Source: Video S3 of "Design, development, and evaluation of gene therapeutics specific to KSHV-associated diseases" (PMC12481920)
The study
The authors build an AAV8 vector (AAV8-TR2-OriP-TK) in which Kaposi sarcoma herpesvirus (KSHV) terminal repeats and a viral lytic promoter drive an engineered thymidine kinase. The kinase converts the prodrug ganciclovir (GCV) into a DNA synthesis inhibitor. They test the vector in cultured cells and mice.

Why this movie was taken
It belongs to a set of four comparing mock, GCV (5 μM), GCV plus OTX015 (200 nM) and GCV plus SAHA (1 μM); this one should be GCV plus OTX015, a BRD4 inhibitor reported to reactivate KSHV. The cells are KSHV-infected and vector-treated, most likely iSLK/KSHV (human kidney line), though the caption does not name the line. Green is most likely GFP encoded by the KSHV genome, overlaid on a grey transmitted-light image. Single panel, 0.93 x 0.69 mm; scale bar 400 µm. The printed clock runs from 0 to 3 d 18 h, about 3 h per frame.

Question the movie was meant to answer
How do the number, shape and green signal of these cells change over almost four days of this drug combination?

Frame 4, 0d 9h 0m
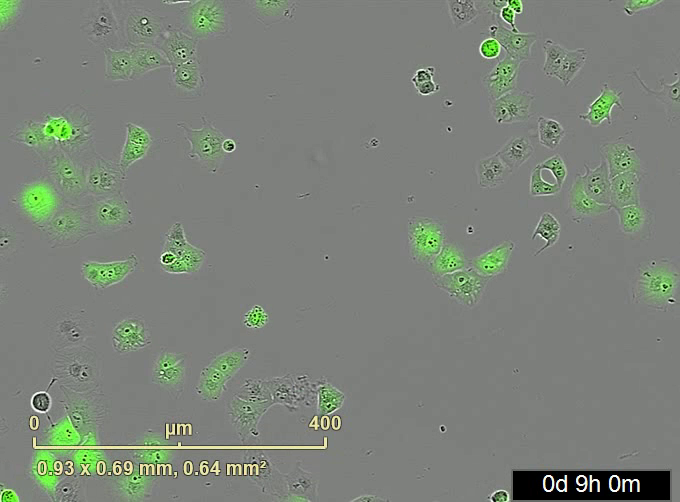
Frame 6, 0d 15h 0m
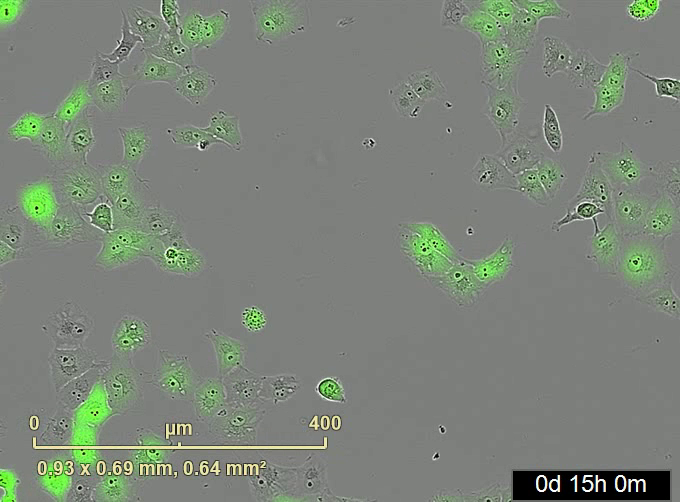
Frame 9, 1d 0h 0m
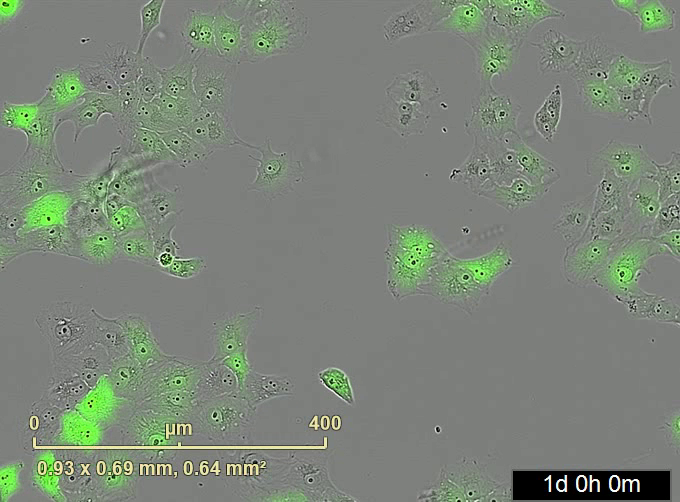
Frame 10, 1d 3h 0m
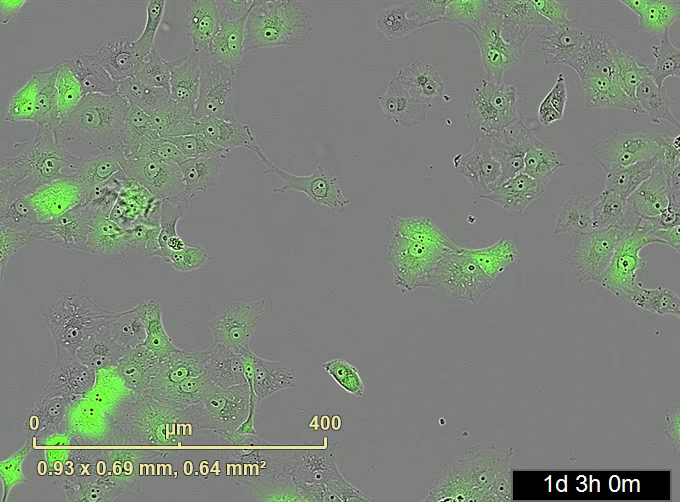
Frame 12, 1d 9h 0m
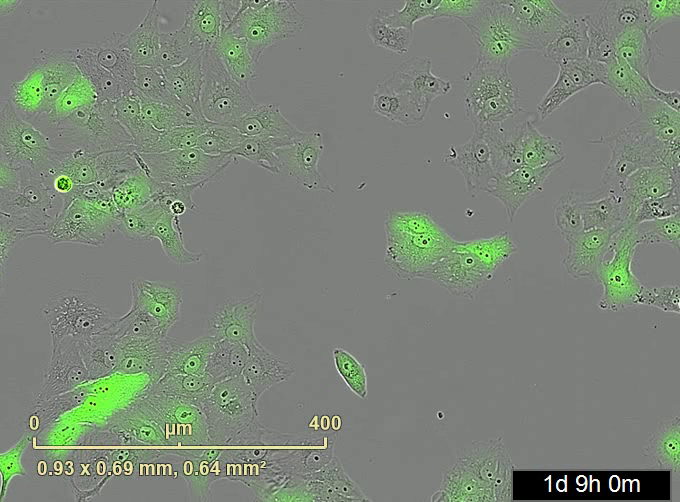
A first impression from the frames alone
Adjacent bright cells, perhaps sisters, collapse in the same 3 h step. Frames: the bright upper-left pair stays flat until 2d 6h, and both members are gone by 2d 9h, with two condensed bodies in their place. In the lowest island, bright touching cells are broad at 1d 21h; by 2d 0h a round body, a bleb cluster and a fragment have appeared, while a third bright neighbour stays flat. After about two days without visible damage, coincidence within 3 h is striking. Established: sister cells can share death timing through inherited protein levels. Inference: inherited kinase dose, episome number or cell-cycle phase could set a shared timer. Local bystander transfer is the rival, although the spared neighbour argues against pure contact. Two cases could be chance during a death wave, and sisterhood is not firmly traced.

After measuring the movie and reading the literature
Some sister cells die together under ganciclovir
Under a kinase-plus-ganciclovir treatment, three of the five sister-cell pairs that could be followed from division to death died within about three hours of each other, but the other two pairs died about 9 and 15 hours apart, so a link between sisters is suggested and not proven.

Untested first: no blind, exhaustive lineage count, no matched set of unrelated touching neighbours, no gap-junction block and no measure of kinase or episome dose. The result rests on five hand-traced pairs.

The cells carry a herpesvirus genome and a vector whose kinase turns ganciclovir into a DNA-synthesis poison. The supplement confirms iSLK cells imaged every 3 h, this movie being ganciclovir plus OTX015.

The observation holds. The bright upper-left pair are sisters: one bright cell, a double ball at frame 4, two joined cells at frame 5. Both are flat at frame 19, and by frame 20 both are condensed bodies, about 48 h after birth. In the lowest island two of three bright cells collapse between frames 16 and 17, but their common birth was not seen, and the 'spared' third neighbour dies by frame 20.

Five pairs could be traced from division to both deaths. Three of five died within one step: the upper-left pair, a right-hand pair, and an isolated pair in the ganciclovir-only movie. Two of five did not: gaps of about 9 h and 15 h. Given the death wave, three of five has chance probability 0.03-0.10; the main movie alone, two of four, gives 0.10-0.27. Pairs with a lost or surviving daughter were dropped, which favours concordance.

Contact alone is a poor explanation. A dimmer cell wedged between the upper-left sisters outlives both. Adjacent sisters can still die 9 h apart. One bright SAHA cell dies about 48 h before the non-sister dim cell it touches. Exchange limited to sisters is not excluded: all three concordant pairs were touching, and the paper invokes gap-junction transfer. Inherited intrinsic state is the best reading, about even odds, with chance the main rival. What would be inherited is not visible here.

The paper's text, Figs 3, 5, 6 and supplement mmc1 give bulk growth, bulk GFP, caspase staining and bystander killing, with no lineages. The phenomenon is known: sister death times correlate under cisplatin (PMC6299096, 93 pairs) and vincristine (PMC6303304). I found no TK/ganciclovir example. What remains new is the setting only. A decisive test is 10-15 min lineage tracking with many sister, neighbour and random pairs, a kinase reporter and a gap-junction blocker.

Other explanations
1. Chance within a death wave, with conspicuous pairs noticed first: about 33%. For: 2 of 5 pairs discordant; chance of 3 of 5 is 0.03-0.10 before allowing for hand selection; 14-26% of random pairs fall within one step. Against: 3 of 5 is more than the 0.7-1.3 pairs expected.

2. Exchange only between sisters (gap junction or persistent bridge carrying phosphorylated ganciclovir, or one death triggering the other): about 15%. For: the paper draws gap-junction transfer (Fig. S2B) and shows bystander killing (Fig. 6B); all 3 concordant pairs were still in contact; in the GCV pair the second cell contracts as the first blebs. Against: the wedge cell survives; sisters of pair 4 stayed adjacent yet died about 9 h apart; the right bright group dies one cell at a time. Not tested by a block.

3. Shared local insult or imaging artefact: about 2%. Focus and neighbours are unchanged at the step, and the pairs die at different steps. The only near-identical final frame is 32, a copy of 31.

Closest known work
Nearest, opened (passages): PMC6299096. HCT116 colon cancer cells under cisplatin; death times correlate in sisters (rho about 0.64, 93 pairs) and cousins (0.38, 60 pairs), and unrelated cells at similar distances do not share fate to the same degree. Same: sister death timing after a DNA-damaging drug. Differs: drug, cells, no virus or suicide gene, far larger counts.
Opened (passages): PMC6303304. Vincristine-treated leukaemia cells; sister time-to-death r=0.54, unrelated cells r=0.05.
Abstract openings only: PMC6039982 (A549 pedigrees under yessotoxin); PMC5142513 and PMC3701623 (TK/ganciclovir bystander effect through nanotubes and gap junctions).
Left as new: only the setting, TK/ganciclovir in KSHV-infected iSLK cells, resting on 3 of 5 pairs.

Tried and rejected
Lowest-island pair as sisters: no division seen, so not counted. SAHA bright/dim touching pair as sisters: rejected, the dim cell walks in at frame 4; used as one non-sister contrast. A left main-movie pair of bright touching cells of unknown lineage died about frames 18 and 21, neither for nor against. Several divisions (dim cells on the main right and left, SAHA left and top-right pairs, GCV right pair) were dropped because a daughter was lost, left the field or outlived the movie; dropping pairs with a survivor biases the sample towards concordance. In the GCV movie a sister pair near (165,230) was still flat when last followed. Automated condensed-body counts served only for the shape of the death wave: bodies drift, detach and cluster, and some early counts are mitoses. Mother brightness was not tested as a predictor because the display saturates.

